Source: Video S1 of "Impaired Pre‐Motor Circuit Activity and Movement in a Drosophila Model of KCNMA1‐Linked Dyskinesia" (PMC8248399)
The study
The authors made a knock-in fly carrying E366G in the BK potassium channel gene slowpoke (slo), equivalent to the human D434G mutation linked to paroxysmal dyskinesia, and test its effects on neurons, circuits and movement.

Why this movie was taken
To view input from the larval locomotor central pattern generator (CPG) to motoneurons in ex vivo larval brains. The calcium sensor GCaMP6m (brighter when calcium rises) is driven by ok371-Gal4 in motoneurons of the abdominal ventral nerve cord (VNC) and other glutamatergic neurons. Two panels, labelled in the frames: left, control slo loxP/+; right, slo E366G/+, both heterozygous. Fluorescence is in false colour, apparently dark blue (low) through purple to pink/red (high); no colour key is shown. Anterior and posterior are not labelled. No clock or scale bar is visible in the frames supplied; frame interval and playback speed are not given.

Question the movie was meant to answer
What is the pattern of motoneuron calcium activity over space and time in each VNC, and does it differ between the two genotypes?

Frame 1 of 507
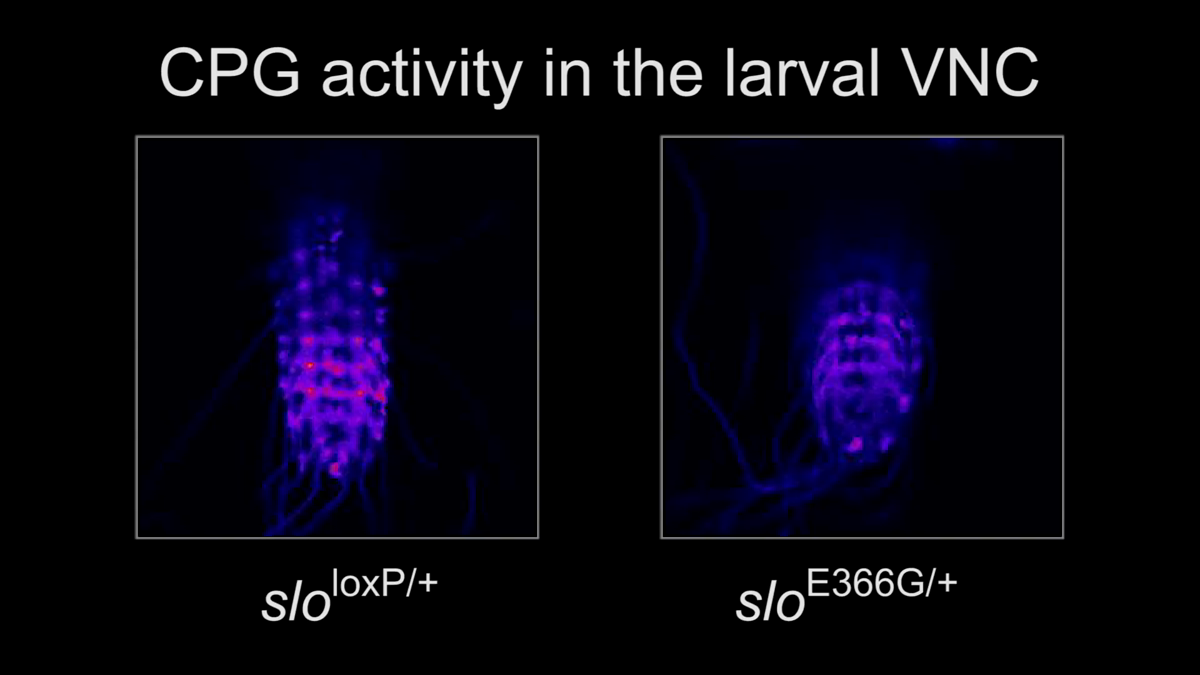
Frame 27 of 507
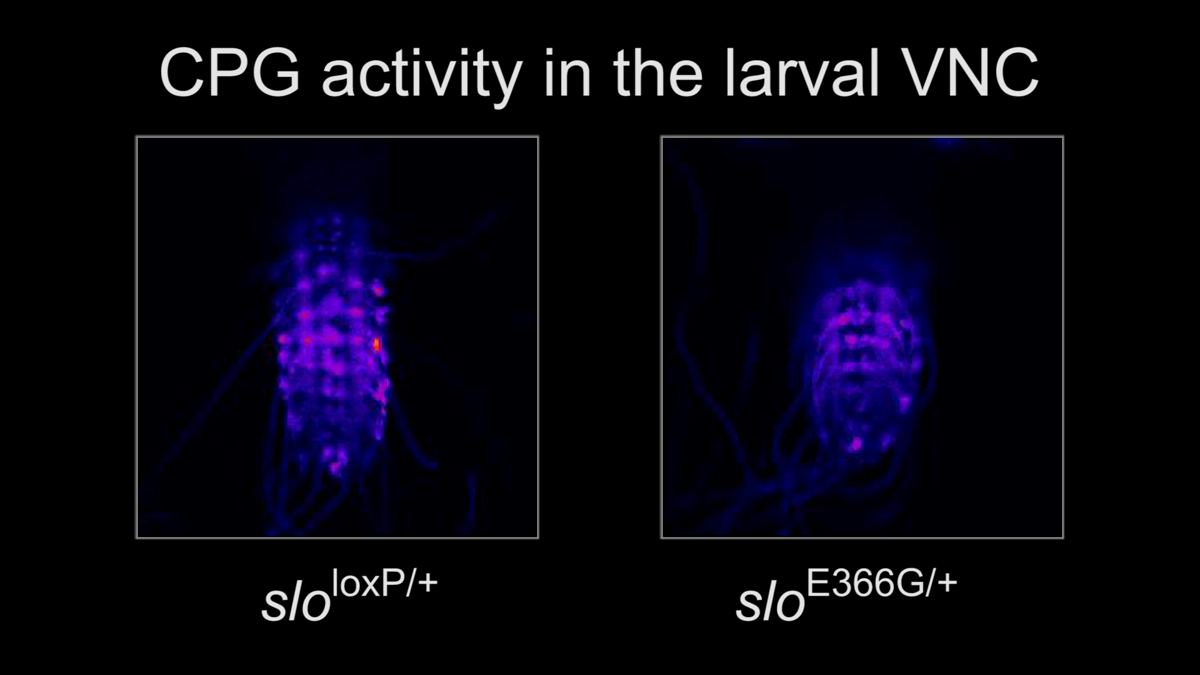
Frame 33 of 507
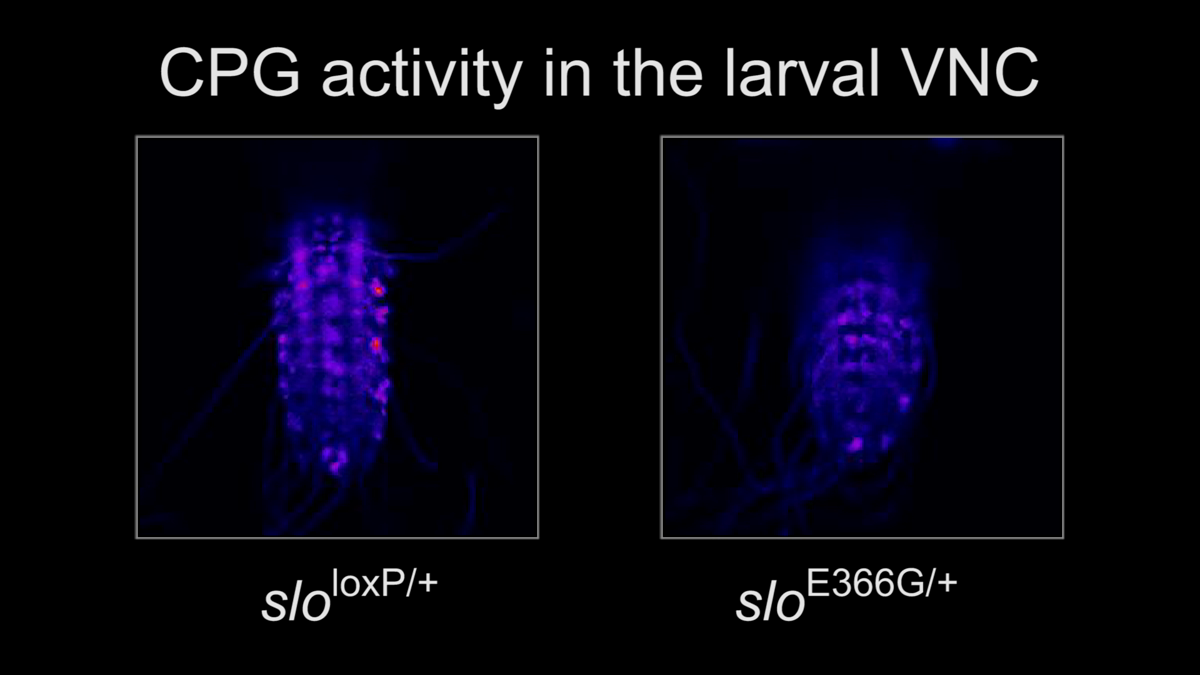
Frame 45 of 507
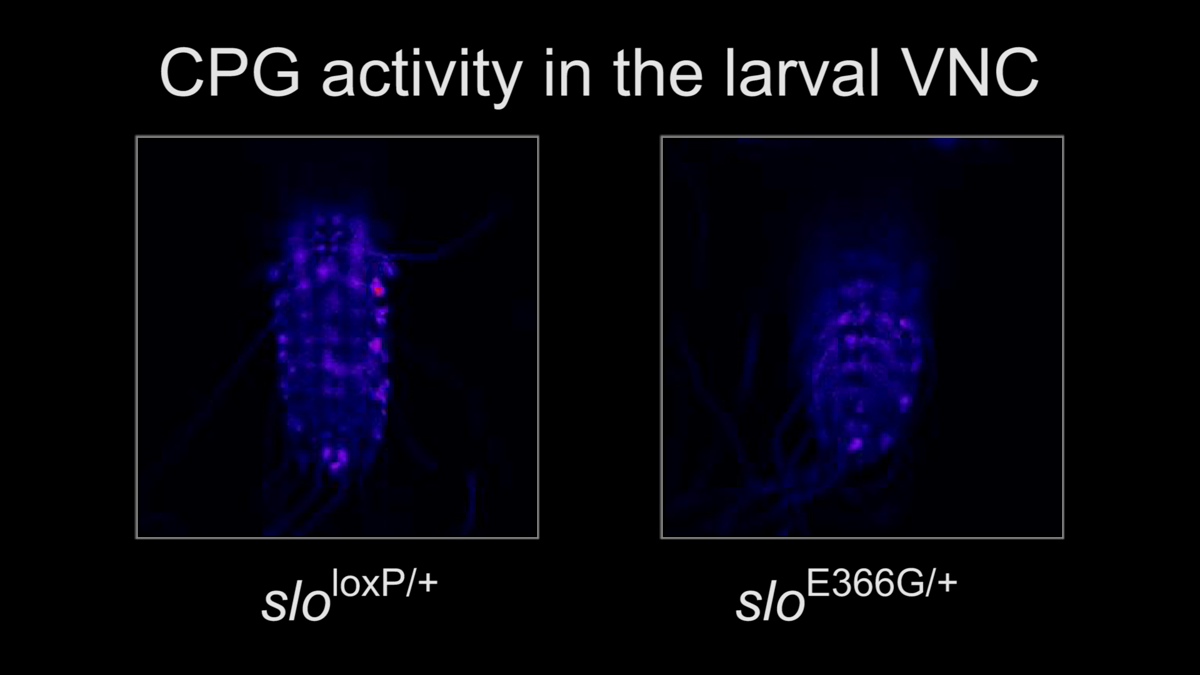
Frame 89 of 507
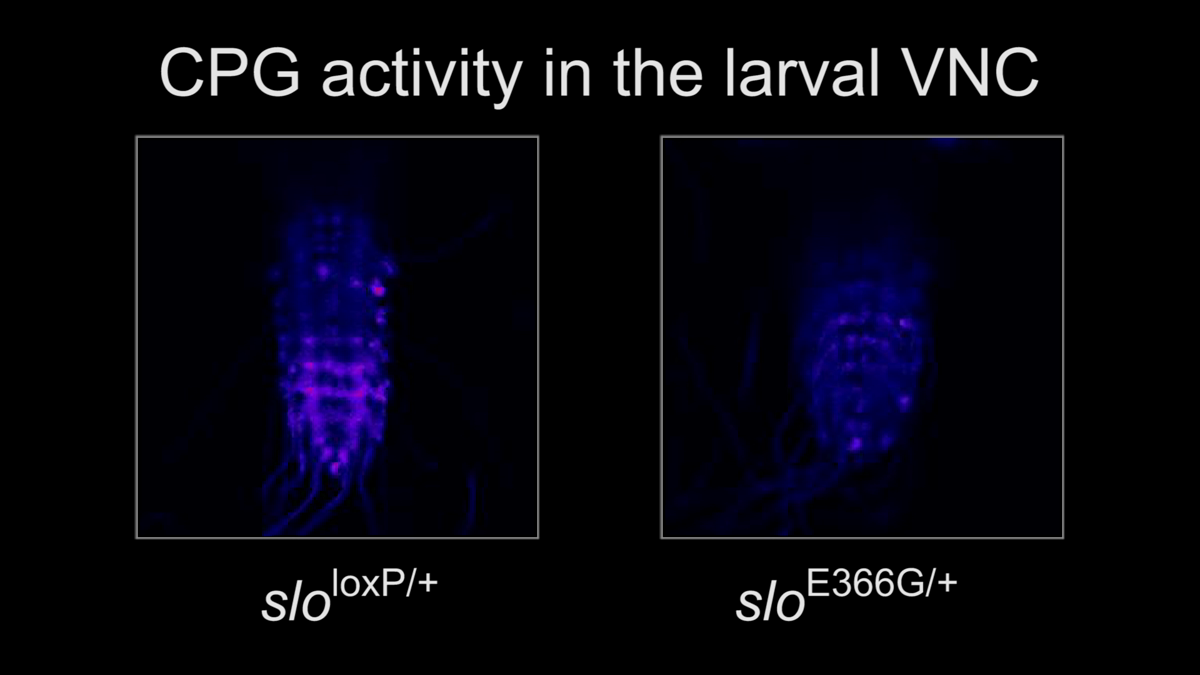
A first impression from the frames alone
A repeatable one-sided anterior state accompanies the irregular waves. Seen: the same side of the anterior neuropil, with an oblique bright cell or cells near the midline, is lit at frame 1, around 125-145 and around 315-333. The midline cells stay lit after the posterior burst begins (137-145, 329-333). Every episode sits beside an irregular wave: the first wave with a posterior rebound near frame 22, the third wave that stalled, and the burst near 293 that failed. Waves starting near 86, 258 and 396 lack this state and run without a stall. Earlier notes linked only one episode to a wave failure and did not count frame 1. Established: one-sided anterior activity in isolated cords is read as a fictive head sweep. Inference: the midline cells may belong to a circuit that biases posterior bursts to pause or fail. Three episodes could be coincidence.

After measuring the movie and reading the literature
One-sided anterior bursts near irregular fictive crawling waves
In one isolated fly-larva nerve cord, the front left side twice lit up on its own, as if the animal were starting to turn, next to crawling waves that stumbled; the midline cells that lit with it behave more like motor neurons of that side, with cell bodies across the midline, than like a circuit that stops waves, though their identity was not tested.

What could not be tested comes first. There is one control cord with seven waves, no labelling and no manipulation, so cell identity, cause and generality are all untested.

The cord does show a one-sided anterior state. Left anterior neuropil rises alone while the right falls to baseline, peaking at frames 132 and 322; the left-right difference reaches 22.7 and 22.6 units against quiet noise of 0.6. Frame 1 catches the tail of another, and a weak fourth at 431 was missed by the reader. All four are leftward. The single mutant cord shows nothing similar.

These are best read as fictive turns. The paper says so, and Fig. 3C arrows the two clear ones. Such activity has been described in isolated cords since 2015.

The oblique midline cell is real but was misread. It lies opposite the active neuropil, in a row of somata co-active with the left neuropil and nerve roots. A low-pass copy of the neuropil difference explains 89% of its left-right signal. It also lights in seven of seven waves, which meets the reader's own condition for refutation, and its afterglow decays much as after an ordinary wave. The simplest inference is a motoneuron of the RP kind, whose soma can lie across the midline from its muscle. Some measurements disagree: only three of four right-side cells fit, and three left-of-midline cells, including the oblique cell's mirror, also follow the left side better. A crossing interneuron remains possible.

The irregular waves are real too: posterior activity dips and rebounds in waves 1, 3 and 5, not in 2, 4, 6 or 7. An episode lies beside three of three irregular waves, but the weak one precedes regular wave 7. The turn clearly comes first in one of three; in wave 5 the burst is already failing when the turn starts; in wave 1 the order is unknown. Waves that open a bout are all regular, so bout position is a confound. The match has a post hoc chance of 0.03, or 0.11 with the weak episode counted.

The published kymograph seems to continue this recording, and by eye shows a left-dominant interval before another failed burst and one before a prolonged burst. It is low resolution, not an independent animal, and its time scale does not match the movie.

The nearest paper opened, PMC12088524, already reports that aborted posterior bursts often fall at switches between motor programs. What is left is a small unreported association in one cord. A braking role for the midline cells is unsupported. Blind scoring of thoracic asymmetry against bursts, matched for bout position, in many cords would settle it.

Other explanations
1) Turn or midline circuit makes posterior bursts fail (reader). For: 3 of 3 irregular waves have an episode alongside; two more suggestive intervals in the kymograph. Against: cells light in 7 of 7 waves, track left neuropil with a lag, turn leads in only 1 of 3, failure leads or ties in 1 of 3, and the weak f431 episode precedes a regular wave. 15% together; midline cells as the brake about 5%.
2) Shared network state or bout position. For: W3, W5 and W7 closely follow another wave; waves W2, W4 and W6, which open a bout, are 3 of 3 regular. Against: only 2 of 3 closely following waves are irregular (W7 is not). 45%.
3) Coincidence. Three asymmetric matching three irregular of seven waves gives 1/35 = 0.03, chosen post hoc; counting f431, 4/35 = 0.11. 35%.
4) W5 asymmetry as a one-sided remnant of the failing wave. Half-rise falls within about 3 frames at y 115-235, slightly earlier anteriorly, which argues against it. Included in the 5% 'other'.
5) Focus, compression or bleaching: reversible, one-sided and includes a nerve root; under 2% for the event itself.
6) Oblique cell as a crossing glutamatergic interneuron: not excluded, about 30%; ok371 labels such cells too.

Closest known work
NEAREST: PMC12088524 (opened; 2025). Head sweeps, aborted forward waves ('posterior bursts'), 32.6% of bursts at switches between motor programs, side-biased preparations, transition matrices. Left as new: an asymmetric episode beside each of three irregular forward waves in one L3 cord, and co-active midline somata; no such statement found in passages read, and its transition-matrix figures were not viewed.
PMC4637366 (opened; 2015): same OK371 calcium imaging; asymmetric activity confined to T3-A5; no wave followed 23% of synchronous posterior events.
PMC4446794 (opened; 2015): thoracic asymmetric output gives turns; intermittent interruption of crawling.
PMC9018013 (opened): asymmetries and non-propagating posterior bursts measured together.
PMC2736389 (opened): RP1 soma just across the midline from its muscle; RP4 beside it.
PMC6264072 (abstract only): a descending neuron causes stop, then head cast.

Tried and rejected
Red+blue sum as intensity: replaced by palette inversion. Mutant ROIs first fell off the cord, redone in a check. Persistent midline activity: decay matches ordinary waves. 'Midline cells silent in ordinary waves': rejected, 7 of 7. One-sided remnant of a forward wave: rows near-synchronous. Not run: a numerical reading of Fig. 3E (its pixels were not available to scripts). Video S2 not opened: adult behaviour.

